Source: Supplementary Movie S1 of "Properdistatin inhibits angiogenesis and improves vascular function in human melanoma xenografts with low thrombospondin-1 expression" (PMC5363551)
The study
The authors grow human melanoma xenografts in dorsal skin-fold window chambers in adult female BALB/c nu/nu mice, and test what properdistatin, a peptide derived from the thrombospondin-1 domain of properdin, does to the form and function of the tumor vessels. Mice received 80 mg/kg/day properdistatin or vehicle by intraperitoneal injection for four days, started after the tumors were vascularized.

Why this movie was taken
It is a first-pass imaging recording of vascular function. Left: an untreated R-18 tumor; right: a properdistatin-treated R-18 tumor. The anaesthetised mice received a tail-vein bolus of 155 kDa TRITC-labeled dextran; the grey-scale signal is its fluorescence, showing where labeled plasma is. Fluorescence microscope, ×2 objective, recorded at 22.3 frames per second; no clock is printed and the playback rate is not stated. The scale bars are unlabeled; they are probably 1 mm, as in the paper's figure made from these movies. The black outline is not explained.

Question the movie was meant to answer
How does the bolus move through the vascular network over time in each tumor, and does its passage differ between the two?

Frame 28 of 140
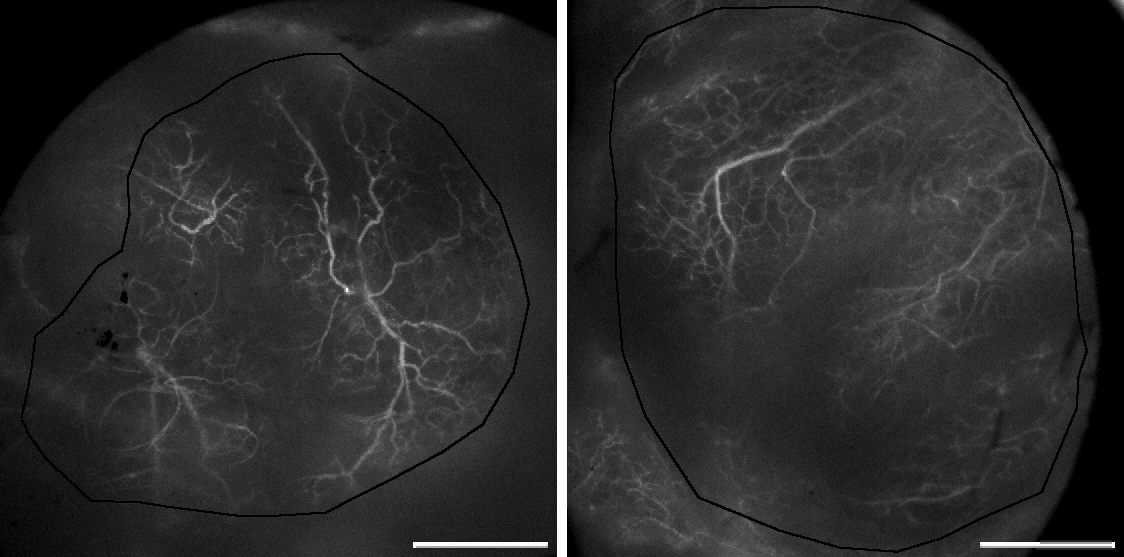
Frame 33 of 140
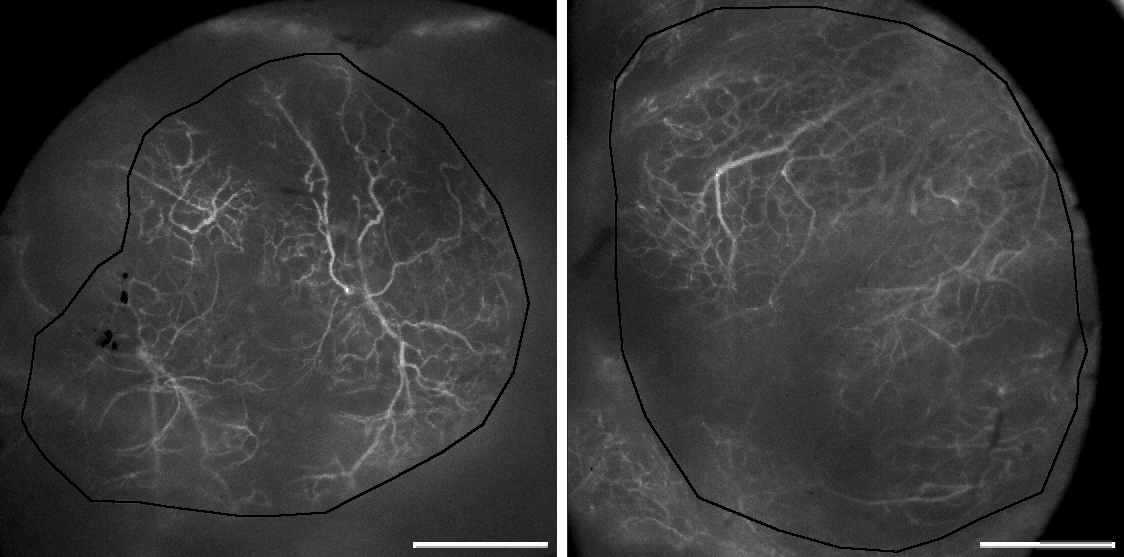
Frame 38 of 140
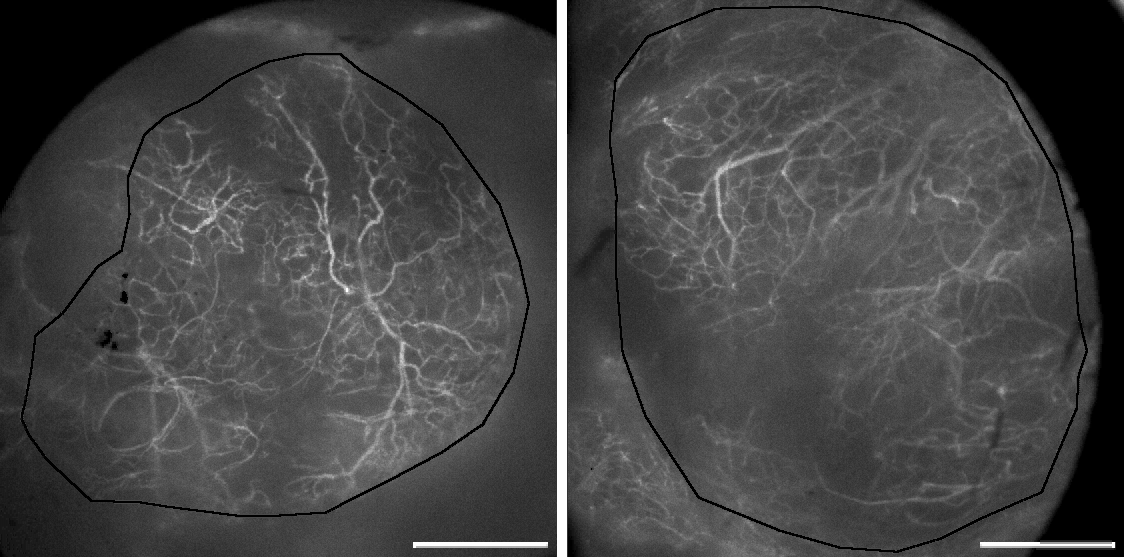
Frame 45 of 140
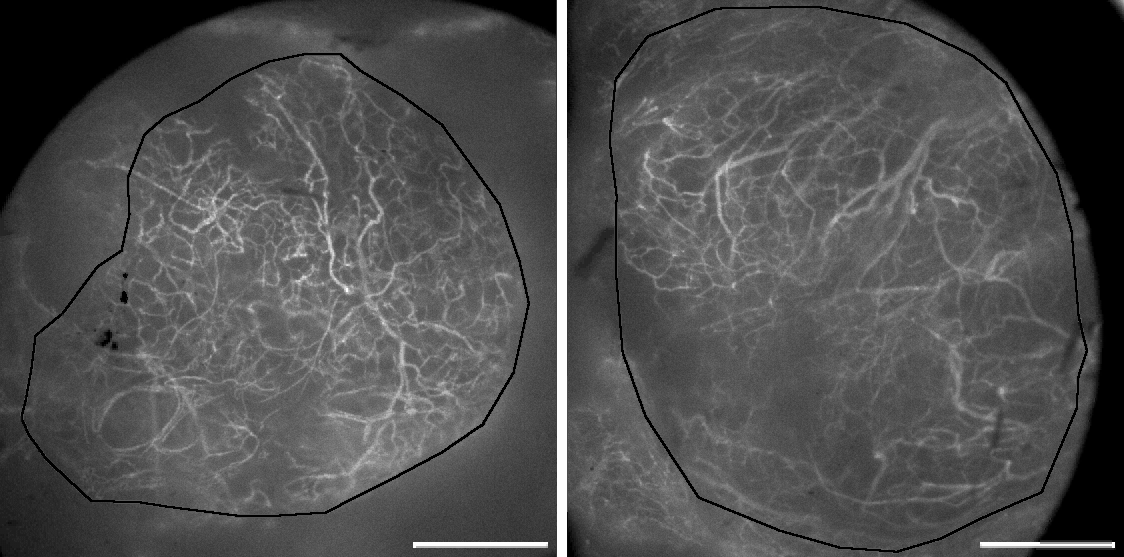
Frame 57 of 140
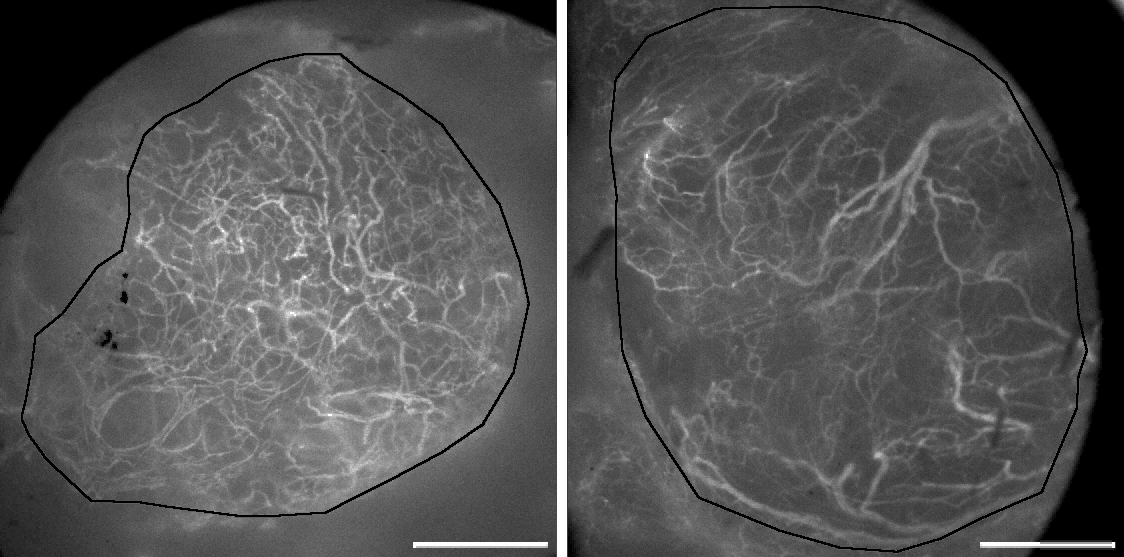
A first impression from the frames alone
The two animals appear to recirculate the bolus at different times, so slower untreated transit may be partly systemic. Seen: arterial trunks in both panels stop gaining on their surroundings at about frames 28-33. The treated upper trunk and its twigs become modestly clearer again around frames 100-120. The untreated upper arteries become faintly distinct only around frames 120-140. Established: the interval between first arrival and recirculation depends on cardiac output, blood volume and anesthesia, not on the tumor. Inference: the untreated mouse may have had a slower whole-body circulation. That alone would lengthen arterial-to-venous lag, so a lag difference between these panels should not be read as tumor resistance without correction. Clearing haze could mimic the weak second rise.

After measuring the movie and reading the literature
Dye returns later in the untreated mouse
In the one movie comparing an untreated and a treated tumor, dye comes round to the arteries a second time later in the untreated mouse, and its first dye wave is also broader, so part of that tumor's slower-looking blood passage may come from the injection or the animal's circulation and not from the tumor.

After an intravenous bolus, dye crosses a tissue once, mixes through the body and returns through the arteries as a lower, broader wave (established; described). The first reader thought this return came earlier in the treated mouse. It does, in the one animal shown per condition.

What cannot be settled comes first. The movie gives no heart rate or injection time. The fit meant to separate a slow injection from a slow circulation was undecided: a broader first pass with the same recirculation delay but a smaller returning fraction explains the untreated curve nearly as well. So a later return is seen, but a longer circulation time is not shown.

What is seen: with local background removed, arteries first peak at frames 33 (untreated) and 30 (treated). They then turn upward again at 70-84 in 9 of 9 treated arteries and at 100-125 in 8 of 8 untreated arteries. The treated second peak is near 115; the untreated one is still rising when the movie ends. Moving the same masks elsewhere in the tumor gives a fall, so clearing haze is an unlikely cause. Individually, 5 of 8 and 7 of 9 arteries beat that control, and one untreated fragment does not rise. Raw brightness falls throughout; the rise exists only relative to background.

The untreated arterial curve is also wider, and stretching the treated curve 1.28-fold nearly overlays it. The tumor's input was thus slower or more spread out. Slower circulation, slower hand injection, or both could do this.

How far does this undercut the tumor comparison? The pooled artery-to-vein lag differs 1.27-fold, but vein by vein it is 1.22 with an interval of 0.94-1.53, too loose to claim a match. Raw pixel lags differ 1.9-fold, like Figure 2A, more than the stretch explains. That contrast disappears after background subtraction, a measure that favors sharp vessels.

The published effect rests on groups of 4-7 tumors, with unchanged arteriolar velocity, faster venules, no effect in D-12 and a loss of small vessels. One pair cannot overturn that. The paper's peak-time difference corrects arrival but not bolus width, and I found no recirculation or arterial curves in the text read, the supplement or any of the five figures.

Correcting for the individual arterial input is known. This is a caution about one representative movie. Observation confirmed; interpretation partly supported. The decisive test is arterial curves and injection timing from all animals.

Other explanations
1. Slower or longer tail-vein injection (0.2 mL, rate not given in the text read). For: wider first pass; same delay with a smaller returning fraction fits nearly as well. Against: simply smearing the treated curve fits worse than a stretch (boxcar 0.063, exponential 0.051 v 0.023). As main cause, about 0.35; not separable here.
2. Clearing haze mimics the rise. Against: moved masks fall while pooled arteries rise. For: raw brightness never rises, and 5 of 17 arteries do not individually beat moved copies. About 0.05.
3. Panels on different time bases; would give a uniform stretch. Against: one frame rate stated, no identical frames, same frame-to-frame noise correlation (-0.234 v -0.235), raw lag ratio agrees with the paper's figure. Odd: 140 frames at 44.8 ms is 6.3 s, the legend says 5.8 s. About 0.04.
4. Slowly clearing tumor vessels overlapping the arteries delay the untreated trough. For: 3 of 10 looser segments reach their minimum only at 117-133, one fragment turns up only at 125. Against: shift seen in separate trees and in the unmixed early pattern. Major contributor, about 0.15.
5. Purely tumor resistance. Explains slow tumor veins, not the wider and later arterial curve; may coexist.

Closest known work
Nearest opened: PMC11379448 (passages), 144 human indocyanine green arterial curves showing a first pass and a delayed recirculation peak, and arguing that individual curves must be used to correct perfusion readouts. Same principle; differs in species, dye, organ and time scale. Left as new: only that this particular published pair shows the problem.
PMC5953239 (abstract only): cardiac-output correction of arterial input in liver MRI; not opened.
Same laboratory: PMC8426228 (passages), PMC5469039 (passages) and PMC3489843 (passages) use BST in window chambers; PMC5469039 again reports lower BST in properdistatin-treated R-18 (P=0.040). No recirculation correction in the passages read.

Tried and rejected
Fixed-recirculation fits: undecided, as above. Free recirculation delay: the untreated peak is cut off and its dispersion hits the fitting bound in both models, so no delay is quoted. Vein-by-vein lag ratio: interval includes 1. Heart rate from flicker: panels share early flicker (correlation 0.68) but not late (-0.07), and peaks lie at the same frequencies in both; unusable. Movement: at most 0.02 px. Saturation: at most 0.03% of pixels. Pixelwise second-rise maps: dominated by vein washout (correlation with late pattern -0.87, -0.78; with early pattern only +0.18, +0.19), weak evidence. Host tissue outside the outline: peaks later in the untreated (66-68 v 48-51) but shows no gradient with distance, so scattered tumor light is not excluded.

